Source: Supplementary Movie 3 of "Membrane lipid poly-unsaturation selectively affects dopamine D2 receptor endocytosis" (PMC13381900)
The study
The authors enrich the membranes of cultured cells with chosen fatty acids and test how this affects trafficking of the dopamine D2 receptor (D2R), a G protein coupled receptor, after agonist is added.

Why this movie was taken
It is one of three matching movies (ethanol vehicle, DHA, DPA); this one shows the DPA treatment (an omega-6 polyunsaturated fatty acid, 30 µM for 24 h). Live HEK-293 cells express SEP-D2R, β-arrestin2-mCherry and untagged GRK2. Left: SEP-D2R; SEP is a GFP variant that is fluorescent at extracellular pH 7.4 but not at endosomal pH 5.5. Right: β-arrestin2-mCherry, same field. Both are greyscale. TIRF microscopy images only about 100 nm at and near the plasma membrane. Imaging is at 0.5 Hz (one frame per 2 s) for 10 min at 37 °C; the D2R agonist quinpirole (10 µM, label "+QPL") is added at about 120 s. Scale bar not defined for the movie; 5 µm in the matching figure.

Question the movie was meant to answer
In DPA-treated cells, does the amount or distribution of either signal at the plasma membrane change after quinpirole, and if so how and when?

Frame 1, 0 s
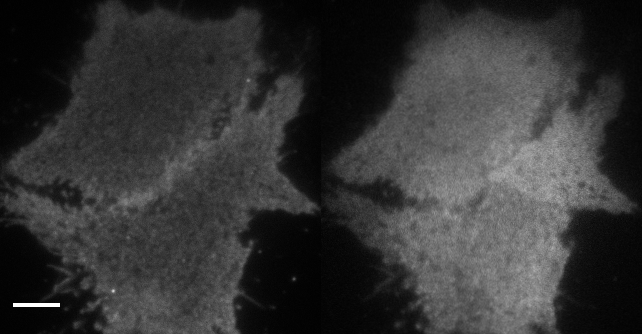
These HEK-293 cells are at rest, with their dopamine D2 receptors spread through the plasma membrane and no agonist yet to gather them. SEP-D2R reports receptor facing the neutral medium, and it fills the adherent membrane as a nearly even sheet, extending into thin filopodia or retraction fibres at the margins. The receptor signal is stronger along the border between neighbouring cells, probably because membranes overlap or fold there. The few isolated bright spots are too sparse to indicate widespread clustering.

β-arrestin2-mCherry is also diffuse, without obvious puncta, as expected for a mostly cytosolic protein of which TIRF catches the layer just beneath the membrane. Its level differs between cells, probably reflecting expression and closeness to the glass.

From other work, quinpirole-bound D2R activates Gi/o, and GRK2, here overexpressed, strengthens β-arrestin2 binding and internalization. GRK2 also phosphorylates D2R, but receptor phosphorylation is not required for either step (PMC10605370). Arrestin can link receptor to clathrin and AP2, so both concentrate in coated pits before internalization and SEP quenching in acidic endosomes. DPA, once incorporated into phospholipids, could alter membrane packing or bending and so influence any of these steps. The experiment asks whether receptor and arrestin cluster, and whether surface receptor then falls; this even distribution is the starting point.

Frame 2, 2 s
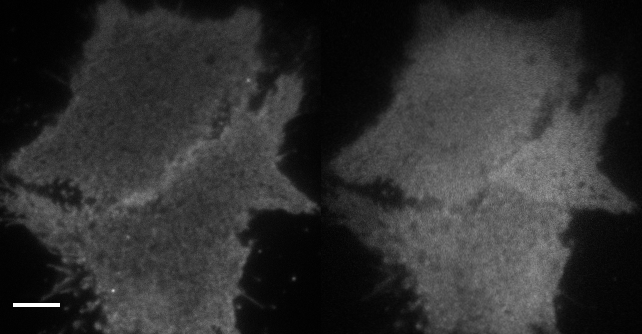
The cells are still at rest: over these 2 s neither D2R nor β-arrestin2 changes its distribution, as expected with no quinpirole present. SEP-D2R remains an even sheet with the same stronger signal along the cell-cell border, and the few isolated bright spots stay in place.

β-arrestin2-mCherry stays diffuse and free of obvious puncta, but is about 15% dimmer in every cell at once, and the empty background dims by a similar fraction. The same first-frame drop occurs in the vehicle and DHA recordings, so it is a start-up effect of the illumination, not arrestin leaving the membrane. This matters for later readings, because a uniform change should not be taken as arrestin dissociation or recruitment. Local clustering would be firmer evidence of a response to agonist.

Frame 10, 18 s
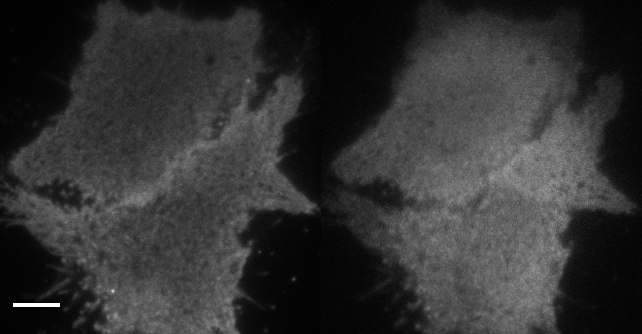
The cells stay at rest, about 100 s before quinpirole, and neither D2R nor β-arrestin2 is being gathered: SEP-D2R remains a continuous sheet, stronger along the cell-cell border, while β-arrestin2-mCherry stays diffuse. The fine mottling is not only noise. Beneath the flicker, a faint pattern of slightly brighter and darker patches keeps its place and is shared by receptor and arrestin, so it probably reflects membrane relief against the glass, or sparse coated pits already holding a little of both proteins.

SEP-D2R brightens by about 10% or more in the main cell bodies over these 16 s with no agonist. Receptor delivery or settling of the TIRF field could both do this, so surface receptor has no flat baseline here.

One faint SEP-D2R spot in the lower cell fades within about 10 s, across a brief loss of focus at 6 s; the brightest, near that cell's edge, persists. The lost spot could be delivered receptor spreading in the membrane or a structure leaving the TIRF layer. With no arrestin punctum there, it gives no sign of arrestin-driven internalization.

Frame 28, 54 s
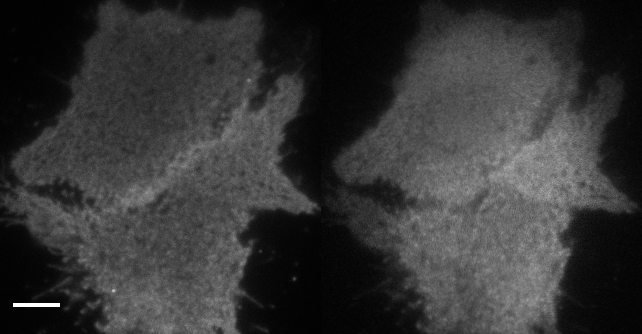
The cells remain at rest, still more than a minute before quinpirole, and D2R and β-arrestin2 hold the same distribution for another 36 s. SEP-D2R stays a continuous sheet and β-arrestin2-mCherry stays diffuse. Neither builds distinct puncta, so there is no sign that unstimulated receptors are recruiting arrestin or collecting further in pits in numbers TIRF can resolve.

SEP-D2R keeps brightening, by 10–14% in the main cell bodies, while arrestin in the same TIRF layer rises only about 4%. Receptor delivery could contribute, but the same pre-agonist rise occurs in the vehicle and DHA recordings, so it is neither a DPA effect nor a response. It means any later loss of surface receptor has to be read against a rising baseline.

The receptor-rich border where the two cells meet changes its fine outline, and small dim patches beside it shift or deepen, probably from ruffling or small changes in membrane-to-glass distance. The bright SEP-D2R spot near the lower cell's edge persists throughout, too long-lived for a typical vesicle-fusion burst; it may be a stable fold or a membrane fragment.

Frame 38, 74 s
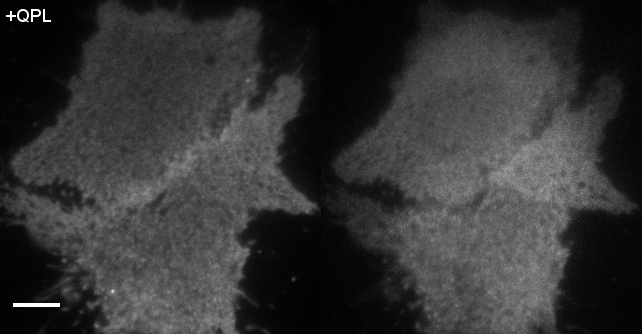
D2R and β-arrestin2 still behave as in resting cells, although a +QPL label has appeared at 60 s. For the 14 s since then, SEP-D2R is a continuous sheet and β-arrestin2-mCherry is diffuse, with no growth of puncta in either. The label precedes the stated addition time by a minute, and in the matching vehicle and DHA recordings it appears at about 120 s. It is therefore probably misplaced here, and this is more likely unstimulated membrane than a slow response to quinpirole.

SEP-D2R continues its gradual pre-agonist rise, by about 5%, with no step at the label. Arrestin dims by a similar few per cent in all cells and is simply back at its level of a minute earlier, which fits fluctuating illumination or focus better than arrestin leaving the membrane.

At the cell contact, a narrow dim slit sharpens in SEP-D2R and matches one in arrestin, suggesting membrane lifting locally from the glass rather than endocytosis.

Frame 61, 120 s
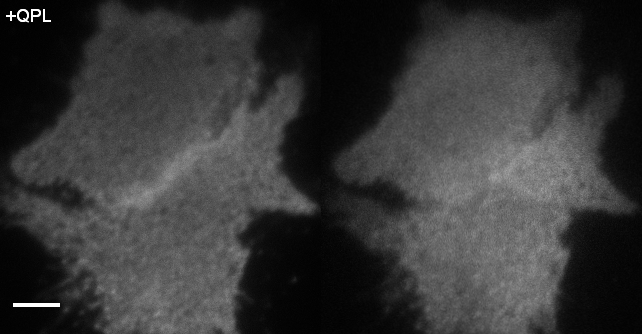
From 74 to 118 s the cells show no response: SEP-D2R stays a continuous sheet, still brightening by a few per cent, β-arrestin2-mCherry stays diffuse, and neither builds distinct puncta. The faint, fixed mottling shared by both proteins, the persistent receptor spot and the slit at the cell contact also remain.

At 120 s, focus is lost abruptly in both channels. The filopodia, membrane mottling, bright spot and slit blur or vanish together, so their loss is not evidence of internalization, and the smoother, brighter cell-cell border is not evidence of receptor moving there. Small puncta could be missed in this frame.

Such a jolt is common when drug is added, and it falls at the stated addition time, which is also where the label appears in the vehicle and DHA recordings; the DHA recording has the same jolt. D2R is therefore probably only now meeting quinpirole, and the quiet stretch until now was baseline rather than a delay in GRK2 action or arrestin binding.

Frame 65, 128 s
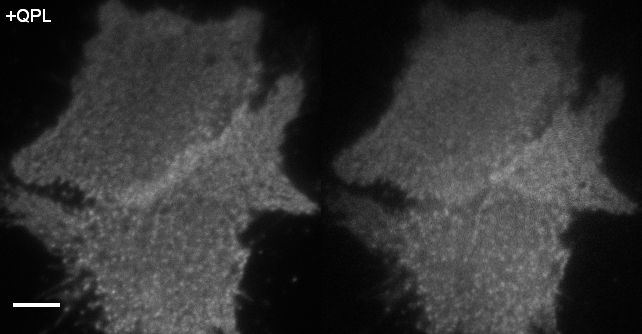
D2R and β-arrestin2 have begun to gather, the first agonist response in these cells. Within about 2–4 s of the jolt the lower cell shows puncta in both channels, and by 128 s they stud its membrane. The upper cell follows more weakly, with small receptor spots and only faint arrestin ones, mostly near the contact. Returning focus sharpens the picture, but contrast already exceeds the in-focus baseline, so the clustering is real. This supports quinpirole arriving near 120 s.

Many of the brightening sites in the lower cell lie where faint spots were already present before agonist. Arrestin is therefore probably carrying quinpirole-bound receptors into structures that already existed, most likely clathrin-coated pits, which would explain so many sites appearing together. Overexpressed GRK2 probably helps arrestin bind. Neither marker clearly leads at this frame rate. The receptor spots still fluoresce, so they remain in neutral surroundings and are not yet evidence of internalization.

Diffuse arrestin dims in all the cells, most in the upper one, without matching receptor loss; refocusing is the likely main cause, since the DHA recording shows an arrestin dip after the same jolt and the vehicle, which had none, does not. A thin curved arrestin line near the contact is probably a membrane fold or overlapping edge.

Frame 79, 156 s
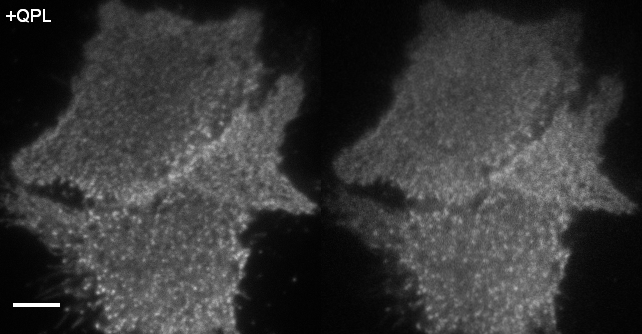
D2R and β-arrestin2 keep loading into the same sites, so the response is strengthening rather than passing. In the lower cell, puncta contrast reaches half its early plateau by about 136 s in both channels, roughly 16 s after the jolt, and then climbs more slowly. Receptor between the puncta does not brighten although the total rises slightly, which suggests capture from the surrounding membrane. Many spots hold their place for several frames, which fits receptor–arrestin complexes captured by anchored clathrin-coated pits better than moving vesicles, though clathrin is not labelled.

The other cells lag by about 6–10 s. The upper cell gains receptor puncta beyond the contact, with arrestin puncta sparser and clearest near it. The wedge-shaped area beside the contact, possibly a third cell, fills with fine, closely packed puncta of both proteins. Lower arrestin expression could contribute to the upper cell's weaker response.

Diffuse arrestin reaches its lowest level near 138 s and is recovering by 156 s, probably following focus. The slit at the contact is visible again, confirming that defocus hid it. Puncta still fluoresce and surface receptor shows no overall fall, so this is clustering, with internalization not yet shown.

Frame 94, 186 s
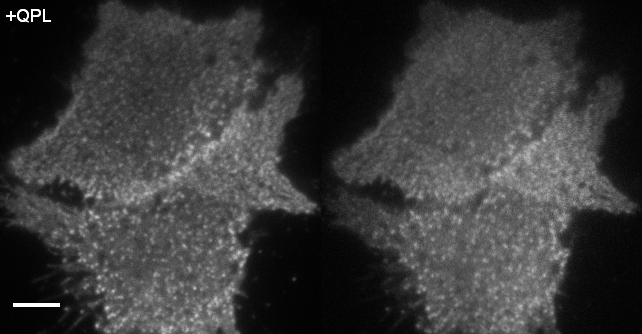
D2R and β-arrestin2 have moved from rapid assembly to a slower, sustained phase: about a minute after the probable quinpirole arrival, the lower cell remains densely studded with puncta in both channels, with little net gain in their contrast since 156 s. Persistent sites, with molecules possibly exchanging within them, would explain this.

β-arrestin2-mCherry brightens by roughly 10–13% in every cell over these 30 s, spots and diffuse layer together, ending near or slightly above its pre-agonist level. Recovery from the earlier focus change probably explains part, but recruitment from the cytosol may add to it. The thin upper arm of the wedge-shaped area supports recruitment: arrestin there is now about 30% above its pre-agonist level while receptor is only 7% up, so closer contact with the glass is a poor explanation.

The upper cell catches up modestly, its receptor puncta standing out beyond the contact while arrestin puncta remain clearest beside it. The wedge-shaped area carries fine arrestin puncta nearly as densely as the lower cell, though lower in contrast over its abundant diffuse arrestin. The upper cell's lower arrestin level therefore remains a possible reason for its weaker clustering.

D2R shows no cell-wide loss, so endocytosis is either limited so far or offset by recycling and delivery.

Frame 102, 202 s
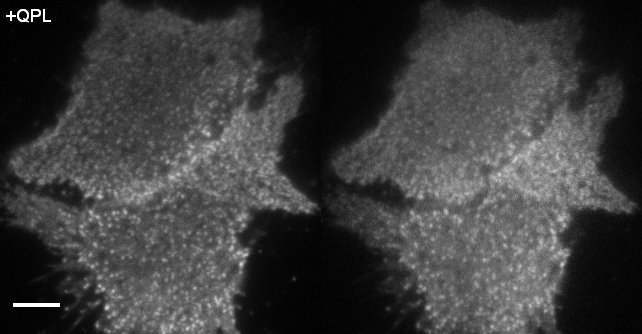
D2R and β-arrestin2 hold their clustered state, with no new phase over these 16 s. The lower cell stays densely studded in both channels, and its arrestin puncta brighten a little together with the diffuse layer, without gaining contrast, so this is not fresh clustering. The upper cell's arrestin puncta also remain sparse and mostly near the contact, so the catching-up noted earlier has not visibly continued.

Most bright puncta, at the lower cell's free edge and in its interior, keep their place throughout: on this timescale roughly nine in ten are still there. Sites that last at least 16 s fit arrestin held with receptor in anchored coated pits; in other cells, such pits commonly take tens of seconds to mature and pinch off, and for another receptor the dwell of receptor with arrestin in pits sets how long arrestin signals (PMC4227836). Some may therefore still be loading or awaiting scission, but no individual internalization can be identified, and surface D2R shows no overall fall.

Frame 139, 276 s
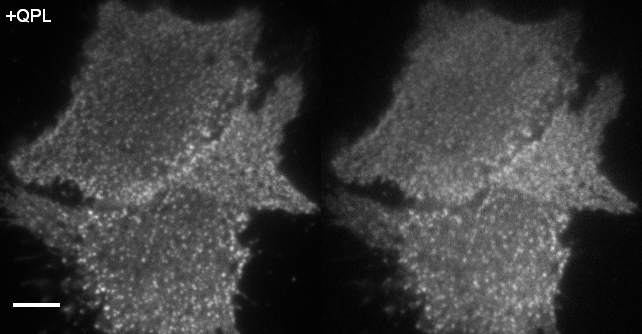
D2R and β-arrestin2 stay clustered about two and a half minutes after the probable quinpirole arrival, and the receptor is slowly becoming more concentrated in its puncta. In the lower cell, SEP-D2R spots stand out more sharply while total receptor signal slips by about 4%. In the upper cell and the wedge-shaped area the total holds or rises slightly. Uniform bleaching would dim spots and background alike and affect all cells, so continued capture into pits, perhaps with some endocytosis in the lower cell, fits better, although small focus shifts contribute.

The upper cell's receptor puncta grow more distinct, and its arrestin puncta beside the contact become somewhat clearer, so its catching-up is slow rather than finished. Its interior still shows little arrestin clustering.

The lower cell's arrestin remains densely punctate, and arrestin near the membrane is about a tenth above its pre-agonist level, peaking near 240 s. Arrestin is thus held at the membrane, not released. Most bright sites stay where they are over a minute, so the plateau comes mainly from lasting sites, with some exchange. The small receptor loss does not establish net internalization.

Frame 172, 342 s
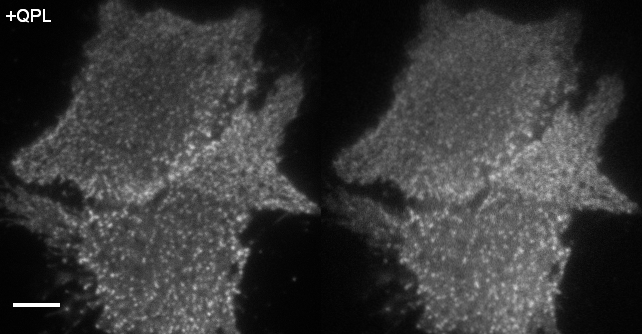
D2R and β-arrestin2 remain clustered nearly four minutes after the probable quinpirole arrival, a plateau with no sign of arrestin release or receptor dispersal. In the lower cell, puncta still stud the membrane in both channels, and total receptor signal falls by about 6% over these 66 s, mostly between the puncta. The upper cell and the wedge-shaped area lose only 1–2%, so bleaching alone does not explain the lower cell's loss; continued capture with some endocytosis, or a local change in distance from the glass, could.

Most bright sites keep their places, in the interior as well as along the margins, while a minority are lost or replaced. One bright receptor spot near an edge fades from about 288 to 336 s. That could be a pit pinching off and its receptor being quenched, receptor dispersing, or the site leaving the TIRF layer.

The upper cell's arrestin puncta by the contact are modestly clearer, so its slow recruitment continues there. Fine receptor streaks also appear near the gap at its lower margin, with hints in arrestin, probably local membrane folding rather than endocytosis. D2R persists across the surface, so any net internalization remains modest.

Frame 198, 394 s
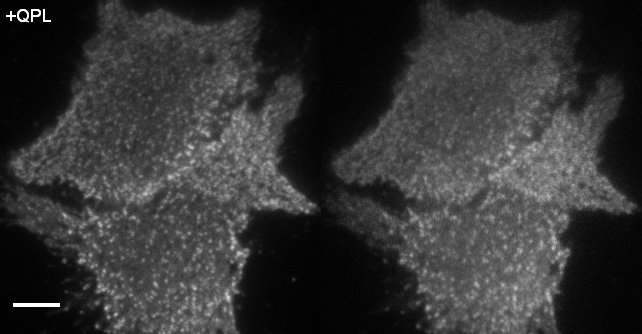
D2R and β-arrestin2 remain clustered about four and a half minutes after the probable quinpirole arrival, with no new phase over these 52 s. The lower cell keeps dense puncta in both channels, and the upper cell's receptor puncta stay distinct while its arrestin puncta are still clearest beside the contact.

Individual sites do change. One bright arrestin punctum at the lower cell's free edge, near the wedge-shaped area, persists until about 368 s, then weakens and is no longer prominent by 386 s. Arrestin may have dissociated there, or a pit may have pinched off and left the TIRF layer; one site cannot decide, but it supports turnover beneath the plateau.

Arrestin dims slightly across all the cells, spots and diffuse layer alike, so bleaching or a small focus change fits better than general release. Receptor persists across the surface, so endocytosis is probably modest or balanced by recycling and delivery.

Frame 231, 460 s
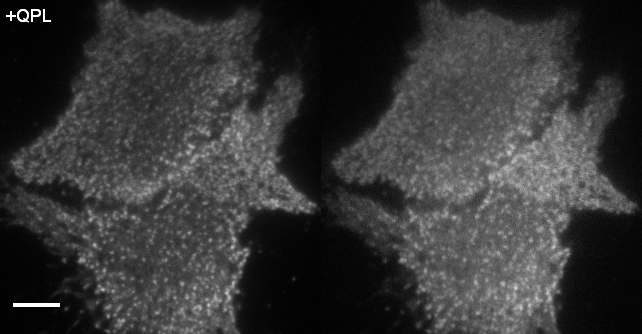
D2R and β-arrestin2 stay clustered more than five and a half minutes after the probable quinpirole arrival. In the lower cell, arrestin puncta are as numerous and as distinct from the diffuse layer as at 394 s, so there is no sign of arrestin letting go. SEP-D2R puncta also remain distinct while total receptor dims by about 4–6% in all the cells, which bleaching, a focus change or slow endocytosis could each produce.

Arrestin puncta along the lower cell's margin and beside the upper cell's contact persist in place, as do most bright interior sites, while some smaller ones come and go. The upper cell shows no further arrestin recruitment.

Beside the slit at the contact, a fine arrestin-lined ridge stays visible and sharpens by about 438–448 s, probably a fold or membrane edge. Surface D2R remains widespread, so the dimming does not establish net internalization.

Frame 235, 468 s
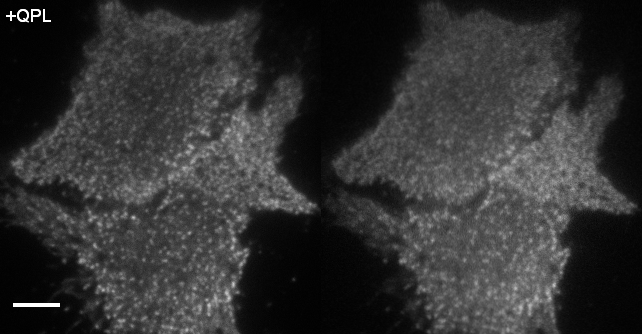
D2R and β-arrestin2 hold their clustered state over these 8 s, with no new recruitment or release. The lower cell stays studded with puncta in both channels, and the upper cell's arrestin puncta beside the contact keep their places from frame to frame, as expected if receptor–arrestin complexes sit in anchored sites, probably coated pits, that outlast this short interval.

β-arrestin2-mCherry ends about a tenth or more dimmer in every cell, including the finely punctate wedge-shaped area, and the empty background dims by a similar fraction. The frame at 460 s was unusually bright, and puncta contrast relative to the diffuse layer is unchanged, so this is a fluctuation in illumination or focus rather than arrestin leaving receptors.

SEP-D2R puncta remain distinct and receptor still covers the surface, so any endocytosis is too slow, or too well balanced by receptor return, to show over 8 s.

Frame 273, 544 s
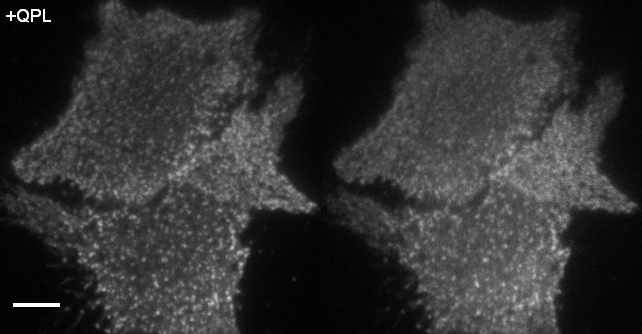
D2R and β-arrestin2 are still held together about seven minutes after the probable quinpirole arrival, with no sign of the response ending. In the lower cell, arrestin puncta stay as numerous and stand out from the diffuse layer as well as before or slightly better. Continued arrestin clustering suggests that agonist-bound receptor is still available to hold it, probably at coated pits.

SEP-D2R dims by about 6% in the lower and upper cells and only about 3% in the body of the wedge-shaped area. Its upper arm loses most, about 10%, but arrestin there falls almost as much, so lifting of the arm from the glass is a likely part of that. Slow endocytosis could contribute elsewhere, but bleaching and changing membrane-to-glass distance are not excluded, and much receptor stays at the surface. Spots along the lower cell's edge and most bright interior sites persist, while smaller ones change.

The ridge beside the slit, beaded with receptor until about 532 s, is faint by 544 s, probably as that fold flattens or lifts.

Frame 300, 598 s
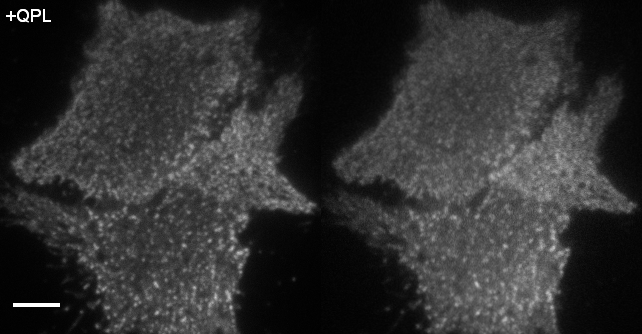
D2R and β-arrestin2 end the recording still clustered, about eight minutes after the probable quinpirole arrival, with no new phase in these 54 s. The lower cell stays studded with puncta in both channels. One bright, slightly elongated interior site carrying both receptor and arrestin keeps its place throughout. It has done so since soon after agonist, growing until about 300 s and lasting over six minutes, so it is probably a flat clathrin plaque or a pit slot that refills rather than one maturing pit. Most other bright sites are also retained while weaker spots change. The upper cell's arrestin remains weakly clustered.

The receptor-lined ridge beside the slit is faintly visible again by 598 s, so its fading at 544 s was a passing change in membrane height rather than a lasting loss.

In these DPA-treated cells, then, quinpirole mainly changes distribution: rapid co-clustering, then a sustained plateau. From its peak near 200–240 s, SEP-D2R falls by about a quarter in the lower cell but only about an eighth in the upper cell and the wedge-shaped area. Uniform bleaching cannot produce that difference, so greater internalization in the strongly responding lower cell is plausible, but so is a local change in distance from the glass. This movie does not prove it.

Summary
From other work, β-arrestin2 binds quinpirole-activated D2R and can link it to clathrin-coated pits; GRK2 strengthens this, although phosphorylation of D2R itself is not required (PMC10605370). For about 120 s, D2R and β-arrestin2 stayed spread over the membrane of these cells, apart from a faint, stable mottling shared by both. The agonist label appears at 60 s, but a focus jolt at 120 s fits the stated addition time, and the matching vehicle and DHA recordings carry the label at 120 s. Both proteins gathered into puncta within 2–4 s of that jolt. Clustering was half-complete by about 136 s in the lower cell and 6–10 s later elsewhere, weakest for arrestin in the upper cell. From about 186 s to 598 s it was a plateau: receptor became slowly more concentrated in its puncta, most bright sites stayed in place, and weaker ones changed. Complexes are probably retained in coated pits or plaques, though clathrin is not labelled. No general arrestin release or receptor dispersal was seen.

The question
Distribution is answered clearly: both signals change from diffuse to punctate after quinpirole, starting within seconds of 120 s and lasting to the end. Compare 118 s with 186, 394 and 598 s.

Amount is answered partly. SEP-D2R was not steady beforehand: it rose by about a third in the main cell bodies before agonist, as also happened in the vehicle and DHA recordings, so the cause is not DPA or quinpirole. It peaked around 200–280 s, then fell by about 26% in the lower cell, 14% in the upper cell and 12% in the wedge-shaped area. Bleaching alone should not differ between cells, so some internalization is plausible, but changing distance from the glass is not excluded. Arrestin near the membrane dipped after the jolt, rose to about 10–20% above its pre-agonist level by 240 s, and drifted back to or below it by the end. Its thin-arm rise of over 40%, with receptor only 7% up, is the best sign of net recruitment.

In the single vehicle recording, clustering begins at the same time and arrestin rises by nearly half; in the DHA recording it barely rises. One recording each, with focus changes, cannot establish a DPA effect. In the paper's separate pH-switching recording, for which no fatty acid is stated, acid-resistant D2R spots became several times more frequent during quinpirole, so D2R vesicles can form in this assay; this movie cannot show them directly.

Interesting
First, many puncta form where faint spots already were: about half of the lower cell's bright sites coincide with one visible before agonist, against 7% by chance. This suggests loading of pre-formed pits. I am confident of the coincidence, less of the identity, because membrane relief could give the same faint pattern. Labelled clathrin and focus lock would decide.

Second, sites last. About 70% of bright sites still have a partner in place 200 s later (chance about 10%), and one elongated receptor–arrestin site lasts over six minutes. In the vehicle and DHA recordings the figure is mostly about 40% (53% for arrestin with DHA). Slower turnover with DPA, plaques, or repeated use of the same places could explain it; cell-to-cell variation is untested. Tracking more cells with labelled clathrin and dynamin, plus acid–neutral pH switching, would distinguish retention from repeated endocytosis.

Third, arrestin clustering differs between neighbouring cells: it is dense in the lower cell and, as finer puncta over a brighter diffuse layer, in the wedge-shaped area, but weak in the upper cell, which has the least diffuse arrestin of the three and whose receptor puncta exceed its arrestin puncta. Arrestin or GRK2 level might set this. I am fairly sure of the pattern, unsure of the cause. Tagged GRK2 and arrestin-knockout cells would test it.

